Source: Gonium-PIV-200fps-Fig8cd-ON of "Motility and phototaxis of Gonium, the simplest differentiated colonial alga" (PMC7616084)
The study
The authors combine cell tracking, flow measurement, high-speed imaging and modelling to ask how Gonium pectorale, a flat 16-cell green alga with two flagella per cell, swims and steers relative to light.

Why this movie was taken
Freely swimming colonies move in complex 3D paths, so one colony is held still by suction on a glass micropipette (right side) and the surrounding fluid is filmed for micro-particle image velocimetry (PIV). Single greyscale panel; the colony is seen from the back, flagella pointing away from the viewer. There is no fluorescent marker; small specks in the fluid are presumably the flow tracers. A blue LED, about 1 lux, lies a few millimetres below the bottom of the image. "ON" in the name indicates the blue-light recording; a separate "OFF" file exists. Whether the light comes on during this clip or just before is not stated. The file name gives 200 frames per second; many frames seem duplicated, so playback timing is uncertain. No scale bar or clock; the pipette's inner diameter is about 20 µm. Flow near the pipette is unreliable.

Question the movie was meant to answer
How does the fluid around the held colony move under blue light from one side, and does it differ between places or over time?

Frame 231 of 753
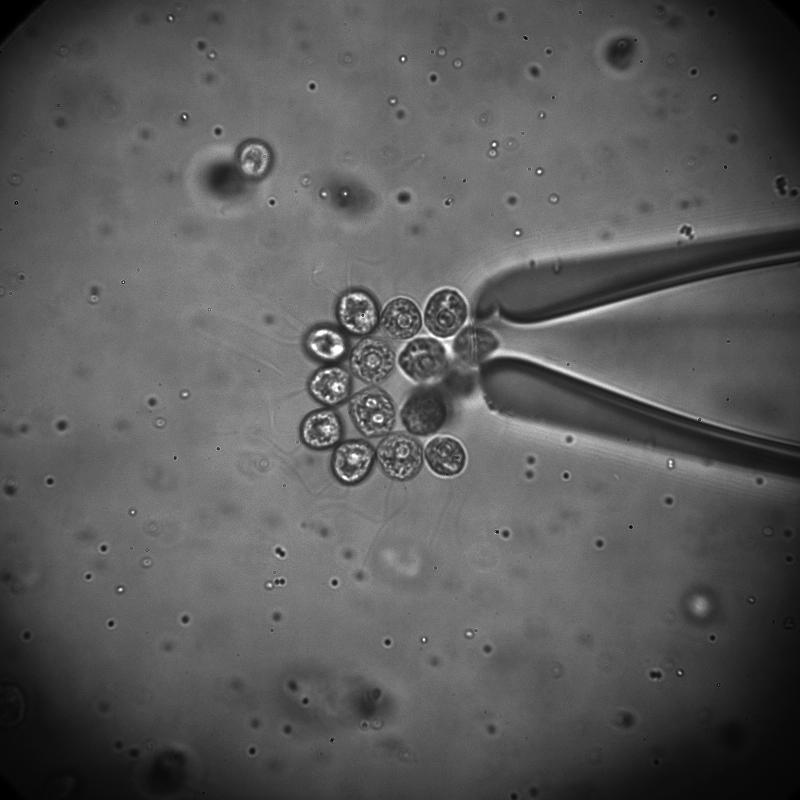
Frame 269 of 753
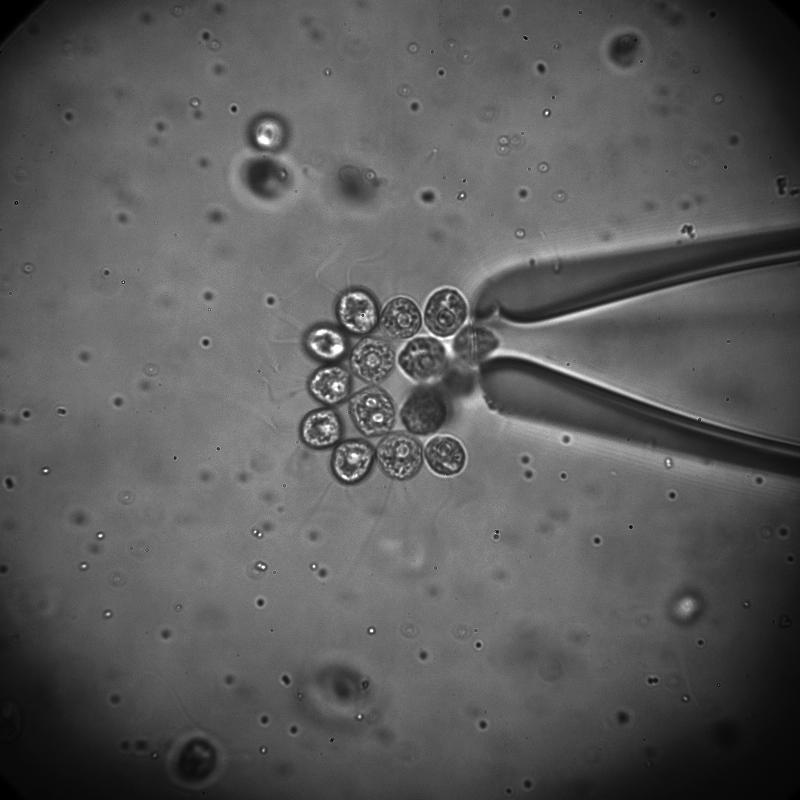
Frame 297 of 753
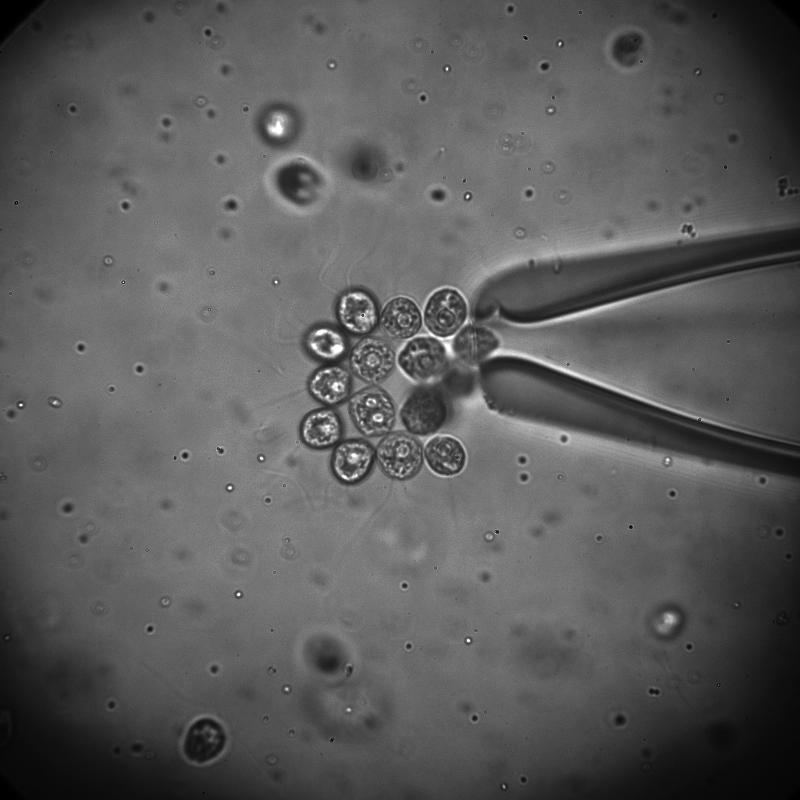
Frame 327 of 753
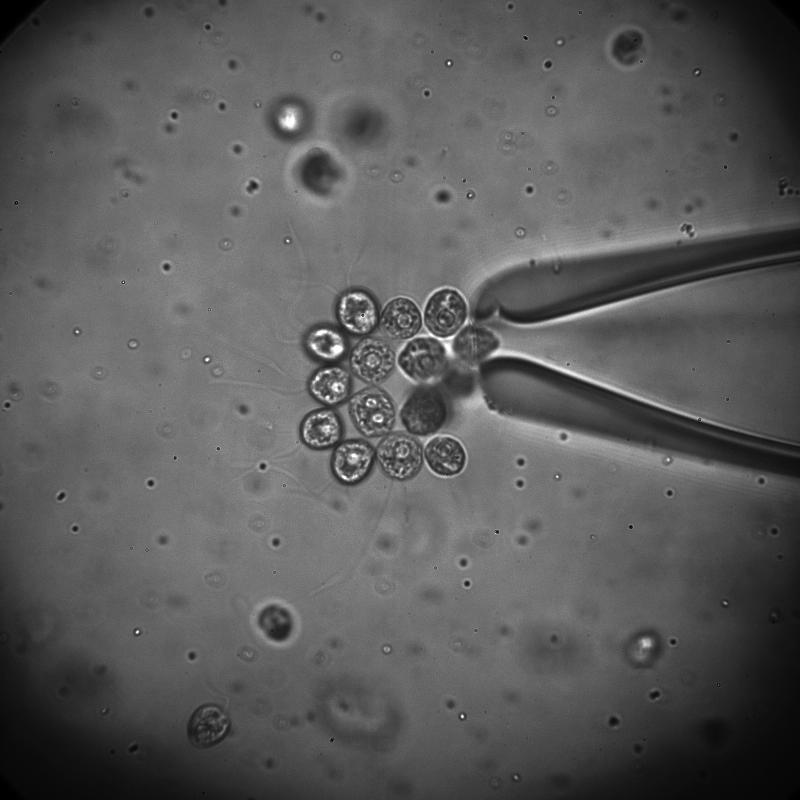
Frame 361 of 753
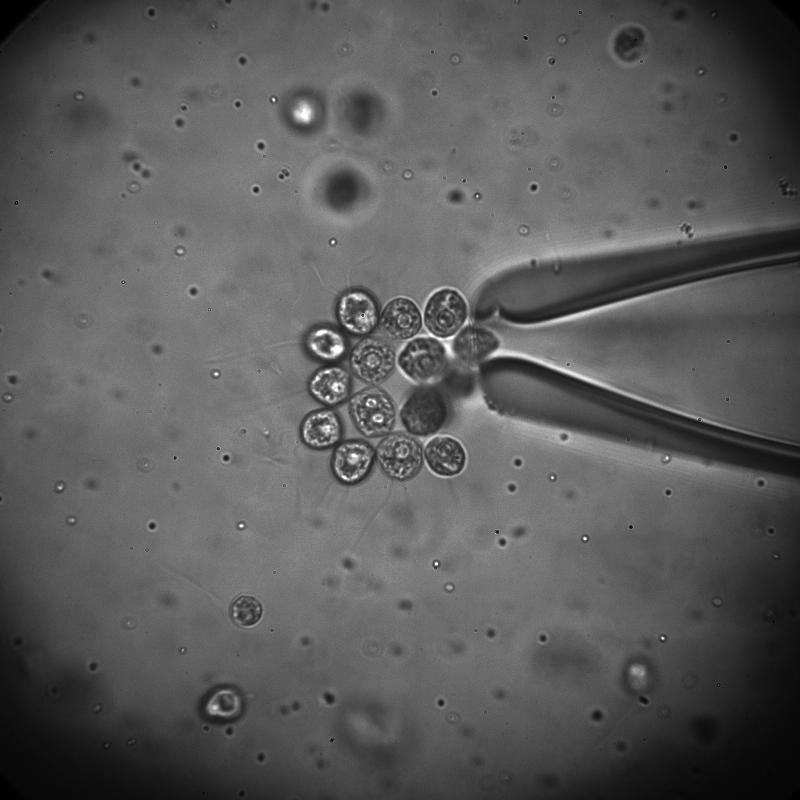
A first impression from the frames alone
The swirl becomes faster on the lit side, opposite to a simple weakening of lit cells. My notes found the two sides nearly equal up to about frame 231. After that, LED-side tracers ran about twice as fast, and the difference persisted. In other work, lit peripheral cells briefly weaken and then recover, so a lasting lit-side excess is not the expected sign, and full adaptation should remove any difference. Lit cells may settle at a stronger beat when the plate cannot turn. Far-side cells may have weakened, or loose cells may have slowed the far-side fluid.

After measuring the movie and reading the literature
Lit-side swirl does not speed up
In one clip of one pipette-held 16-cell alga the flow ends up stronger on the lit side than on the far side, but the lit side runs no faster than in the dark; instead the measured far-side flow is lower, for a reason this clip cannot settle.

Tests that could not be run come first: no second colony with light and tracers, no LED on the other side, no bead depth, and no usable beat rates. Everything below is one colony, one lit clip and one dark clip.

A held Gonium colony drives a clockwise swirl. The first reader saw it become about twice as fast on the lit side after frame 231 and suggested that lit cells settle at a stronger beat.

The imbalance is measurable. The lit-to-far ratio is 1.63 [1.34-2.08] after frame 231 and 1.27 [0.98-1.68] before. The start was not equal: 1.47 in the first half second, 0.90 in the next. That dip, 27 to 17.5 µm/s on the lit side and back to about 20-24, matches the sign of the published drop and recovery (Fig. 9a).

The title claim fails. Compared at the same places, the late lit side differs from the dark clip by +0.1 µm/s [-2.7, 2.7]. What differs is the far side, -5.0 [-7.4, -2.6], lower at 36 of 50 sites and in 6 of 6 late time blocks compared with the dark average, although 1 of 4 dark blocks is equally low. The left flank is lower too. Relative to the dark clip, the late ratio is raised 1.38-fold [1.14-1.67].

Why the far side reads low is not settled. My first draft blamed loose cells. A same-site comparison made since then goes against that as a shown cause: late far-side windows with loose cells were not clearly slower than clear ones at any of three thresholds. Masking gives mixed results: one mask removes the excess over the dark clip (1.24 against 1.26), two keep it (1.51, 1.61), and the strictest gives 1.80 pooled but reverses in the last 1.3 s on 10-12 sites. Tracks and correlation also disagree about the dark baseline, and the correlation under-reads fast flow. I therefore favour sampling effects, without proof; real far-side weakening or slow colony drift remain open.

The source paper (nearest known work, PMC7616084) plots this recording as lit-side drop and return to symmetry with the far side about constant, though Fig. 9a normalises each side to its dark value and pools two experiments. Related volvocine papers describe transient drop and adaptation. What is left is a lower far side in one clip, not a faster lit side.

The deciding experiment is a long dark baseline, then LED on alternate sides, on several colonies without loose cells.

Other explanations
1. Far-side (and left-flank) cells really weaken after the step (about 20%). For: T -5.0 [-7.4, -2.6], 36/50 sites; left flank lower; the upper right patch of Fig. 8b is dimmer in 8d. Against: Fig. 9a keeps the shaded side nearly constant; one mask removes the effect. Separate missing test: beat rates, or the LED on the other side.
2. Standing asymmetry or slow drift of this colony unrelated to light (about 20%). For: OFF B/T 1.18, blocks 0.99-1.53; the clips are not continuous. Against: late ON exceeds OFF 1.38-fold [1.14-1.67]. Needs a long dark recording.
3. Lit cells settle at a stronger beat (about 4%). Against: no gain over OFF (+0.1 [-2.7, 2.7]). Fig. 9b has a brief trans overshoot at about 4.5-6 s, after this clip ends. If the whole colony slowed with time, a hidden relative gain is possible but untested.
4. Movie flipped against the LED (about 1%). Against: outline and swirl match Fig. 8b-d.

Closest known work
PMC7616084 (opened; source, nearest): same recording, lit-side drop and recovery with the far side about constant. Left over: a late lit/far ratio of 1.63 and a lower far side in this one clip pair, unexplained.
PMC7616094 (opened at keyword passages): adaptive response across volvocine algae; dark-side flow stronger than light-side during the response, opposite in sign.
PMC2920248 (opened at keyword passages): Volvox rousseletii slows within 1 s of light and recovers in 3-4 s; no lasting lit-side excess in those passages.

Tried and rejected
Loose cells as the proven cause: withdrawn, same-site comparison does not show slowing. Bead tracks: few independent beads, mixed depths. Whole-window correlation: dominated by slow beads. First PIV maps gave no output, rerun lighter. Beat spectra by sector: erratic, uninformative. Vertical flip: rejected. Strictest mask (thr 4): too few sites. No duplicates among kept frames, though every second frame was unavailable.

